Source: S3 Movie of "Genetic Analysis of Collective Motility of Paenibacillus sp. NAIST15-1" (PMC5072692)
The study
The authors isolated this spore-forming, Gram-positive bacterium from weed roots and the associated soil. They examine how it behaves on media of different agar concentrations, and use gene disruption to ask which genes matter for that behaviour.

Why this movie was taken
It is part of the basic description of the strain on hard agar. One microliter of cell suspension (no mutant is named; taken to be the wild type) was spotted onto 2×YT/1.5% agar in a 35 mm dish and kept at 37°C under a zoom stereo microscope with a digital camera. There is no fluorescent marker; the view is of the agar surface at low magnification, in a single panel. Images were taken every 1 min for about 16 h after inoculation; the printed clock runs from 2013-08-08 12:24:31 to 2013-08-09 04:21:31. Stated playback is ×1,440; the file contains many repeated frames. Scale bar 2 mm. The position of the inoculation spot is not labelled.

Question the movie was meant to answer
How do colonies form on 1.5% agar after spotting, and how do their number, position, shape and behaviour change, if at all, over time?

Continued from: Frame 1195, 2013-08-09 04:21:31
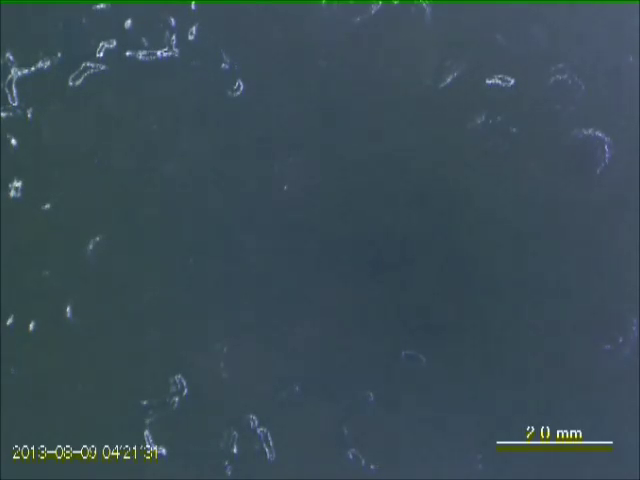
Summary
*Paenibacillus* sp. NAIST15-1 cells spread over hard agar as dense groups that switch between travelling and turning in place, stop turning from the inside of the swarm outward, then merge into a layer. Flagella working in a shared liquid film, perhaps with a secreted wetting agent, probably drive this; neither is visible here. Companion movies of the strain show moving clusters built of aligned rods, and separated, unaligned cells after water is added. At 12:24 the agar was nearly bare. Microcolonies grew from specks in the presumed drop footprint from about 12:56, and a group lay more than 5 mm beyond it by 15:25. From about 16:00 to 19:05, rafts travelled at up to roughly 4 µm/s, too fast for division. Streams curled into discs and loops, one loop reopened into a raft (17:24-17:35), and a turning disc took up most of that raft (18:38-19:24), reaching 3.4 mm by 19:59. After about 21:10 long-range travel stopped, while discs kept turning. Turning ended at about 19:15 near the drop and about midnight at the far side. Groups then joined, leaving a nearly continuous, quiet layer by 04:21.

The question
The colonies are not fixed mounds: they form, travel, round up, turn, exchange cells and finally merge. The number of bright features rises from a few in the first hours to a peak near 20:15, then falls steadily to the end; one disc can show several, so this is only a guide. Position changes mainly before about 21:00. Shape alternates between comma-shaped rafts and spiral-rimmed discs. Ridges can be followed through full turns around several discs: most turn counterclockwise, the largest clockwise, at up to about 20° per minute, and they slow before stopping.

The movie answers this clearly for formation, movement, rotation and shape change, but only partly for number, because groups cross the field edge and thin layers are hard to see. The cause of the arrest is not answered.

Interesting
1. The arrest of turning moved outward. Discs about 1 mm from the footprint centre stopped at about 19:15 to 22:00, those near 4 mm at about 22:15 to 22:50, and those 8-10 mm away at about 23:30 to 00:00. Local crowding, nutrient use or drying could explain this. I am confident of the trend, not the cause. Adding medium or moisture at one stopped disc would test it.

2. Contact did not always cause capture: one disc wound in a raft in its own turning direction, yet other groups rounded beside discs unabsorbed (20:15, 20:51). Turning direction, group size or film wetness could decide. I am fairly sure of the outcomes, not the cause. Mixing two fluorescently labelled strains would show cell exchange, and scoring turning direction at each contact would test the first idea.

3. Late narrow, closed outlines shrank in place, so they may be gaps between merged discs rather than raised groups. One lies beside the site of the largest early dome, which dimmed from about 18:00, was ringed by cells and was no longer distinct after about 22:30. Confidence is moderate for gaps. Surface profiling would measure height, and single-cell tracking would show whether cells in the final layer still move.

